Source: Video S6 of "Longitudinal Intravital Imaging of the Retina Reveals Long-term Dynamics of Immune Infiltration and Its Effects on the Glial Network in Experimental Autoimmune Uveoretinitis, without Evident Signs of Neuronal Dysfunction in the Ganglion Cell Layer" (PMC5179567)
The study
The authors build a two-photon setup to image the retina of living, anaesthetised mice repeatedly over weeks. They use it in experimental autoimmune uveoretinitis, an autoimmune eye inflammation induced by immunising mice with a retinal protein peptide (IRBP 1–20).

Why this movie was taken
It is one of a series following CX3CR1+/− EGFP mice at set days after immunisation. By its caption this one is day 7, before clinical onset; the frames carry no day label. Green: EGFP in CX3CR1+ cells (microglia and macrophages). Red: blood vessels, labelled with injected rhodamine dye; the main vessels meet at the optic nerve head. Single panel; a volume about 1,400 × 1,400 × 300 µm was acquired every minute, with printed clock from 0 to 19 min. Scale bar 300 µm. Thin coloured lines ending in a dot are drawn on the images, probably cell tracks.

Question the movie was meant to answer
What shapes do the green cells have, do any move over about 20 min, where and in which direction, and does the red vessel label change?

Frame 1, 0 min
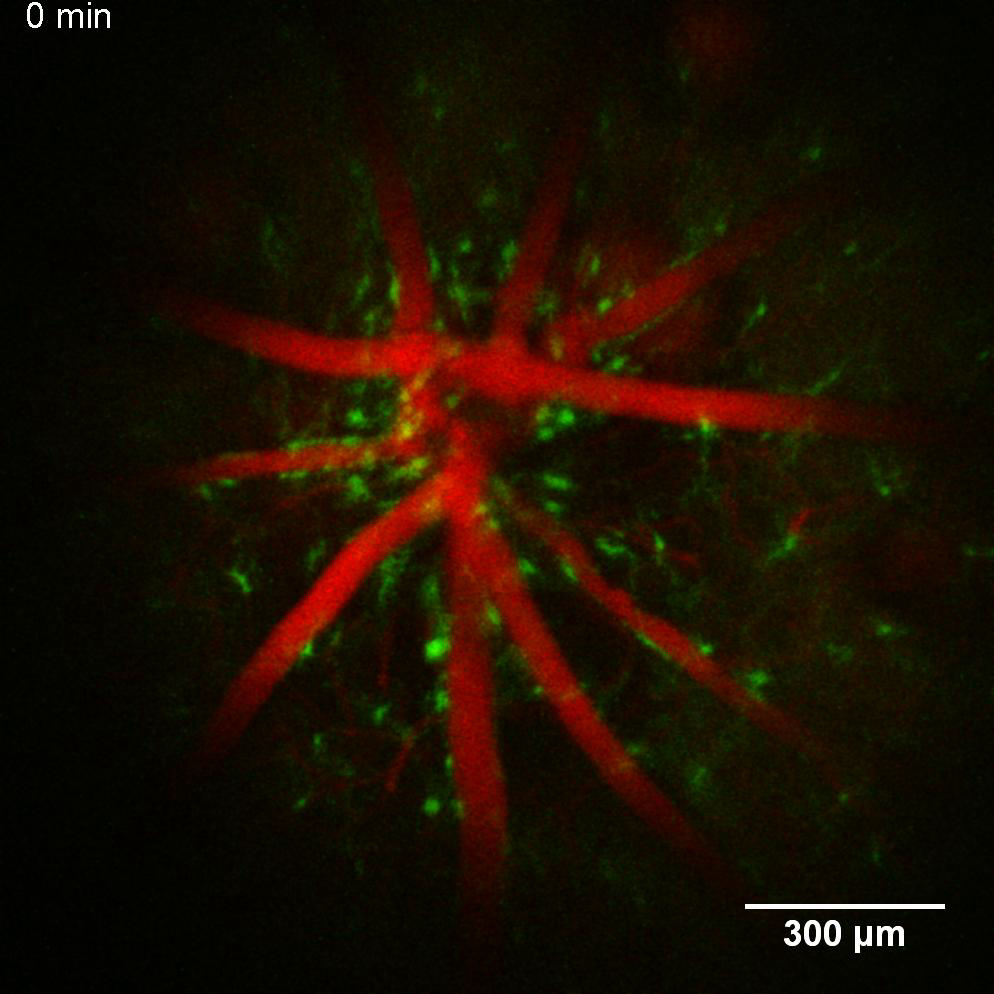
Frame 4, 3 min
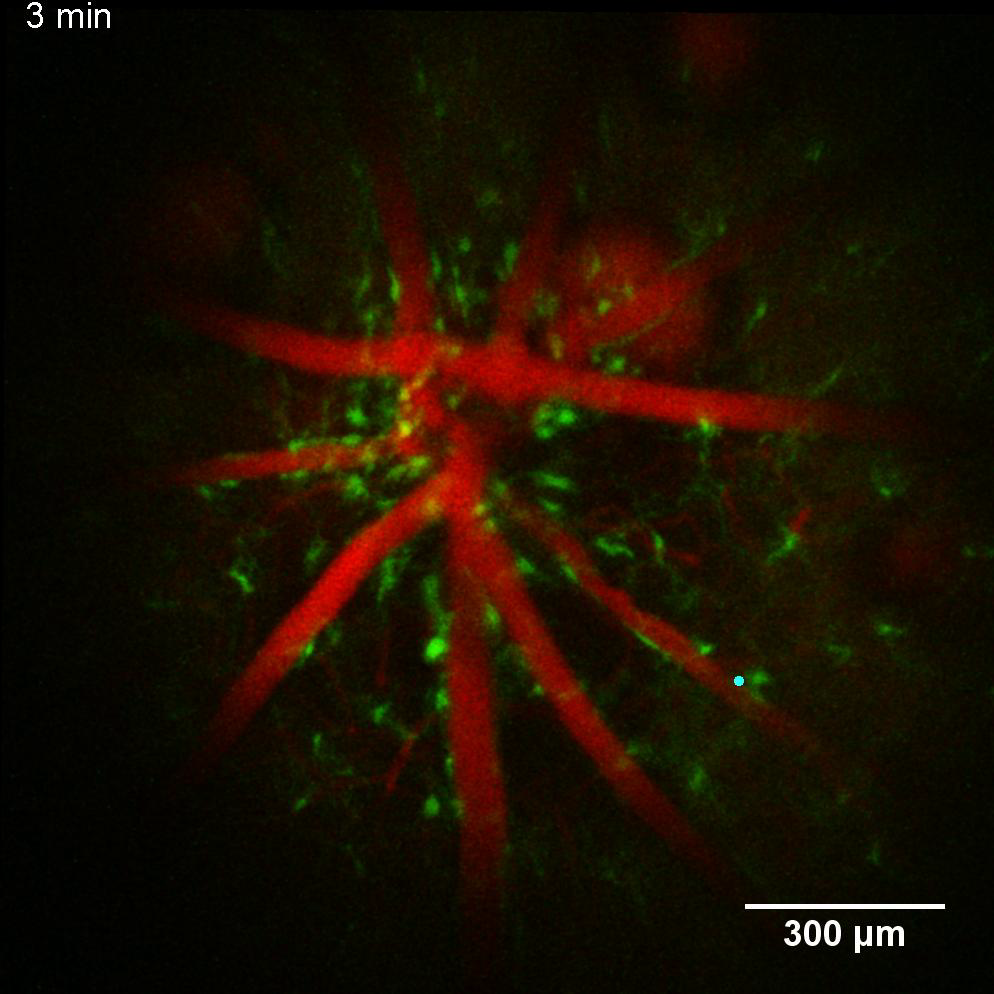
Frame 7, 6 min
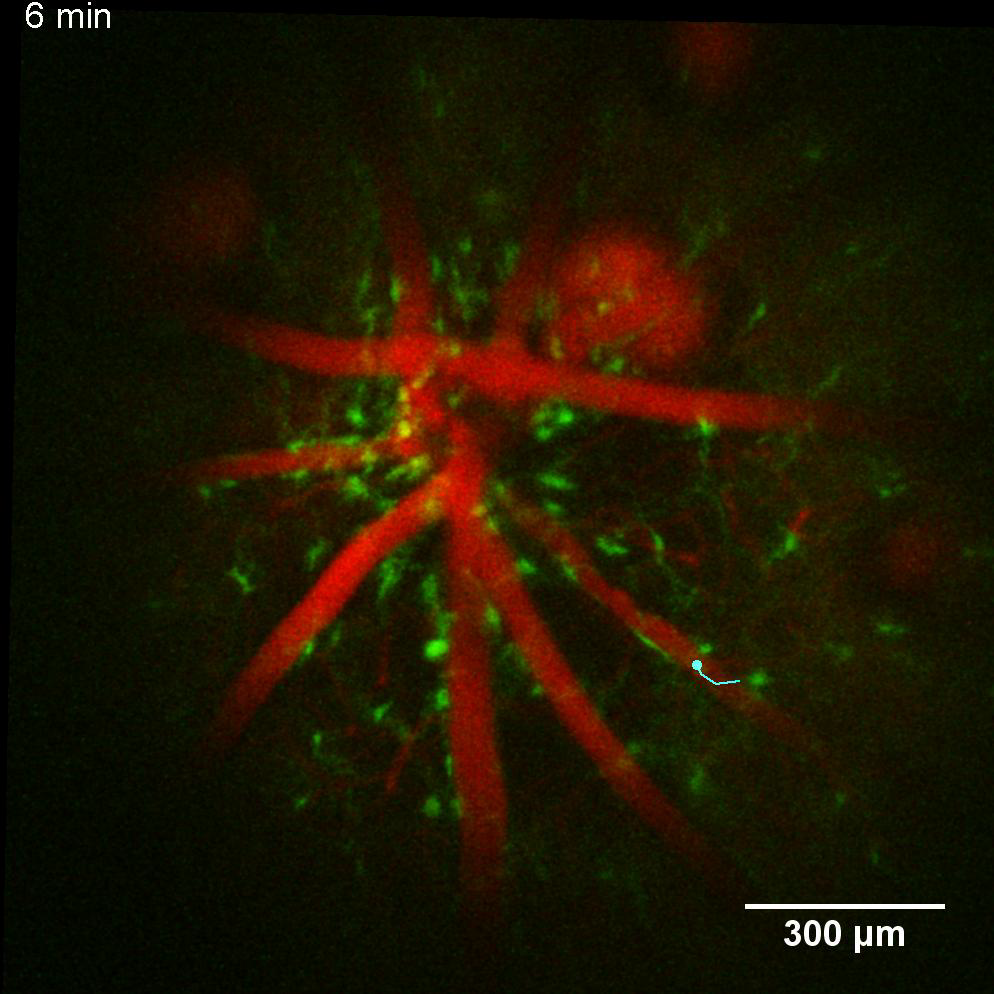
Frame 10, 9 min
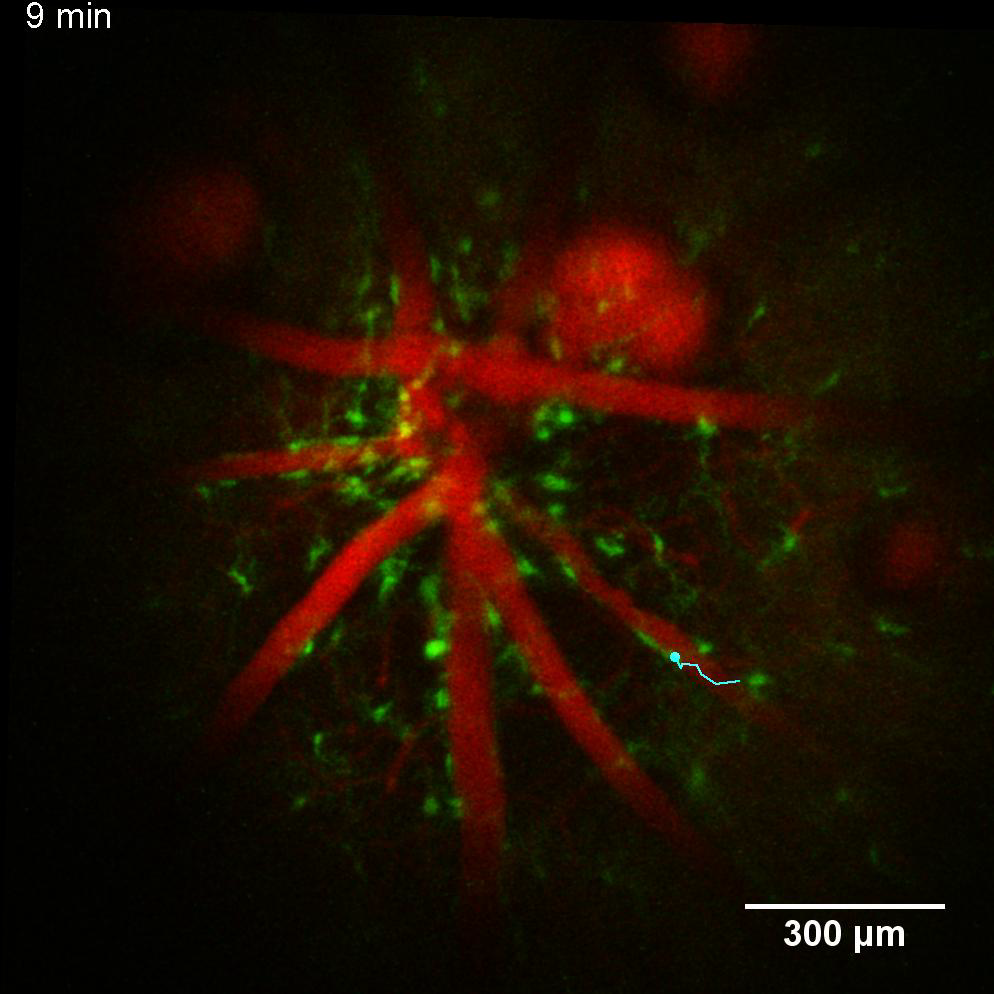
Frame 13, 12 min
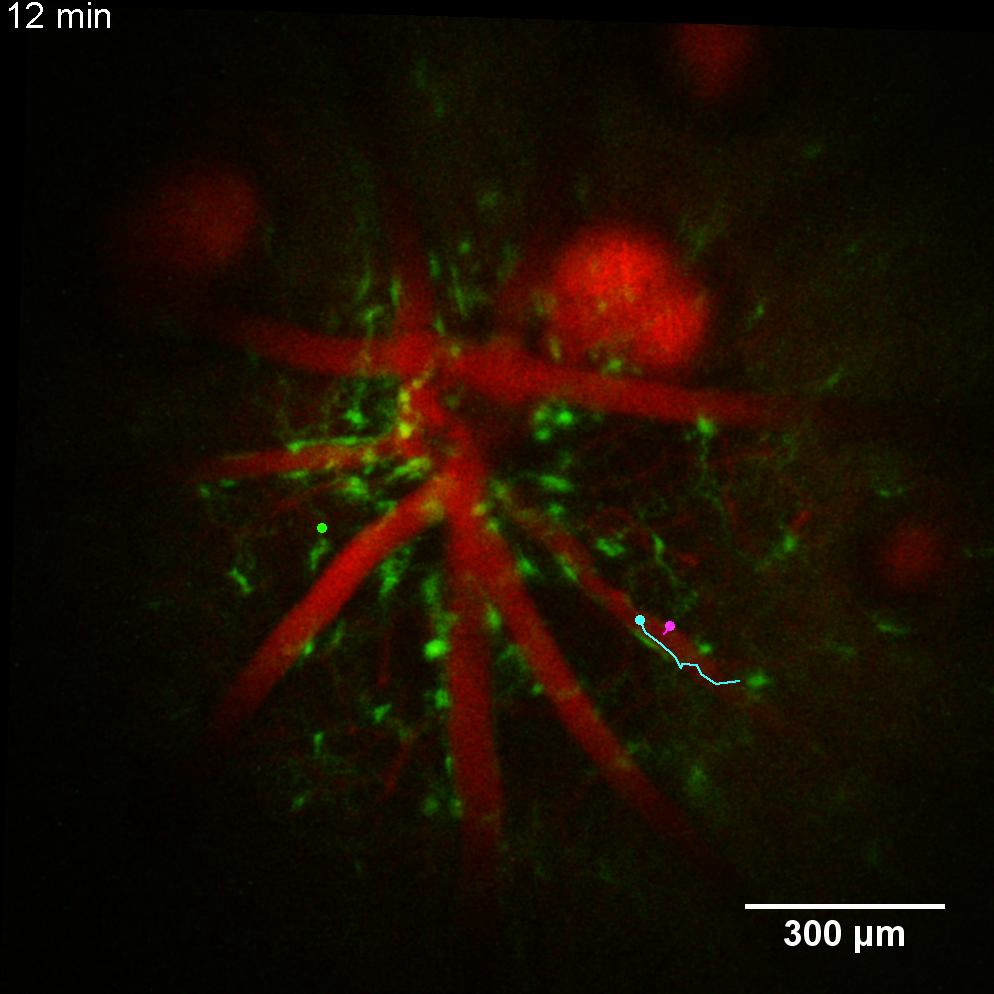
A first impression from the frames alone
Rhodamine rises inside fixed, rounded outlines while the vessels lose it. Frames: a faint haze beside the disc becomes a bright two-lobed patch roughly 240 µm across by about 10 min, then holds its outline. Smaller round patches elsewhere also become clearer. The lobes do not spread and the tissue between vessels stays dark. Established knowledge: in angiography, filling of a fixed outline suggests dye pooling in a bounded space, whereas a leak into open tissue has a spreading edge. Inference: dye could be collecting beneath the retina or RPE, or the choroid could be showing through a window. If so, an outer-barrier change would precede clinical onset while the inner retinal vessels stay tight. A deeper structure drifting into the scanned volume, or an optical ghost, could look the same.

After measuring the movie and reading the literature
Blood dye builds up in rounded retinal patches
In one mouse seven days into an induced eye inflammation, before visible disease, injected red dye faded from the retinal vessels over 20 minutes while four rounded patches brightened, the largest probably behind a retinal vessel, but the cause is untested and a healthy mouse in the same paper shows similar-looking patches.

The retina keeps blood-borne dye out with two barriers: its own vessels, and the pigment epithelium separating it from the leaky choroid. Do the red patches in this pre-onset eye show the second barrier failing? The tests that would decide this cannot be run here: there is no z-stack, OCT or healthy rhodamine time-lapse. Two results also count against a disease link. The paper's own healthy mouse shows three similar-looking patches in one panel, and 0 of 3 later movies of the series show any.

The observation itself holds, in one eye. Four of four patches brighten while seven of seven vessel boxes lose 44–72% of their red signal, and four of four tissue boxes show no rise. With background removed the large patch rises about fourfold, with half-rise at 5–6 min and a plateau after about 10–13 min; all four time courses are nearly the same. Green does not rise in the patches measured. A steady outline is clean only for the large patch; the upper-left outline wanders by up to 9 pixels, and the top one was not measured.

Depth was testable in one patch. A vessel crosses it brightly at first; late, a dark notch lies within 2–4 pixels of that line at four of six positions, clearly at two. The large patch is therefore probably behind that vessel, and its two lobes probably one patch. The depth of the other three is unknown.

Drift is the serious rival. Green cells dim above the disc and around the patch, brighten to the left, and lose sharpness above the disc; vessels fade unevenly. Yet patches on opposite sides rise together, and on the left the vessel fades while cells brighten. I give drift 0.23. An instrument ghost is disfavoured for the large patch, whose edges kept their retinal position while registration moved the frame by about 9–13 pixels.

The best account, at 0.62, is that small dye (sulforhodamine 101 by the Methods) leaves the blood and collects in deep bounded places: fluid under the retina or pigment layer, or stained choroid seen through a pigment gap. Cause is untested; surgery, laser or handling could produce it.

The paper cites S6–S9 as showing leaky retinal vessels, with no focal patches mentioned in the passages read. The nearest study opened finds tracer leak hard to detect before two weeks; OCT work finds late subretinal oedema and near-normal structure at day 12–13 in another strain. What is left as new is focal dye build-up at day 7, in one eye.

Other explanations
Axial drift or tilt bringing a deep structure into the volume, 0.23. For: the regional green changes, N sharpness loss and uneven vessel fading above. Against: upper-left and right patches, on opposite sides, rise together (r = 0.99); on the left, vessel W falls to 0.28 while cells brighten; cells at the bottom (83→90) and right (64→58, 69 one frame before) change little. Drift may set part of the amplitude. Not decidable without the z-stack.
Optical ghost fixed to the instrument, 0.04. Tested for the large patch only: the border shifts about 9–13 px on the left between clock 4 and 14 min while its edges move about 1–2 px relative to the retina; the notch also argues against it.
Dye or spot in lens, cornea or vitreous, 0.04. Disfavoured for the large patch by the notch; untested for the other three.
Perfused choroidal vessels alone, 0.03. Brightness should follow falling plasma dye.
Spreading leak from retinal vessels, 0.04. No diffuse rise in 4 of 4 tissue boxes.
Damage from surgery, laser or handling: not an alternative signal but an alternative cause of the leading explanation, made plausible by the healthy panel; untested.

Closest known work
Nearest opened: PMC8979956 (passages): IRBP EAU with in vivo dextran tracers (4.4 kDa–2 MDa). Leakage 'difficult to detect before 2 weeks', some at 3 weeks, from retinal vessels and disc; its Discussion says choriocapillaris leakage may be raised. Same: dye leak followed in living EAU retina. Differs: later, larger tracers, no bounded patches in the passages read. What is left as new: focal, bounded, apparently deep dye build-up at day 7, in one eye.
PMC5179567 (source): leaky vessels stated from these movies; no focal patches described in the passages read.
PMC10377264 (opened): weekly OCT in EAU; subretinal oedema in 80–90% but late; disc and vessel scores differ from controls from week 1; controls unchanged.
PMC3653843 (opened): OCT largely normal at day 12–13 in B10.RIII, ERG normal at day 7; speaks against large fluid pockets at day 7, in another strain.
PMC11358488 (opened): RPE expression changes suggesting outer-barrier breakdown; no dye imaging seen.
Abstracts only: PMC3653962 (OCT in EAU from day 15); PMC4826703 and PMC4495785 (human serous detachment with angiography, the known kind).

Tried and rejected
Two separate lobes: less likely than one patch plus vessel shadow, not excluded. Green bleed-through or autofluorescence: rejected, green does not rise. First intensity boxes were misplaced by a coordinate error and are not used. Whether S6 patches predict hazy, cell-rich sites in S7: landmark registration left residuals of 12–86 px; only rough proximity, not claimed. Sharpness in the E window is contaminated by track overlays and cannot prove constant focus; N green sharpness falls, which goes against my reading. Half-maximum tracking of the small patches was too variable to call them fixed.

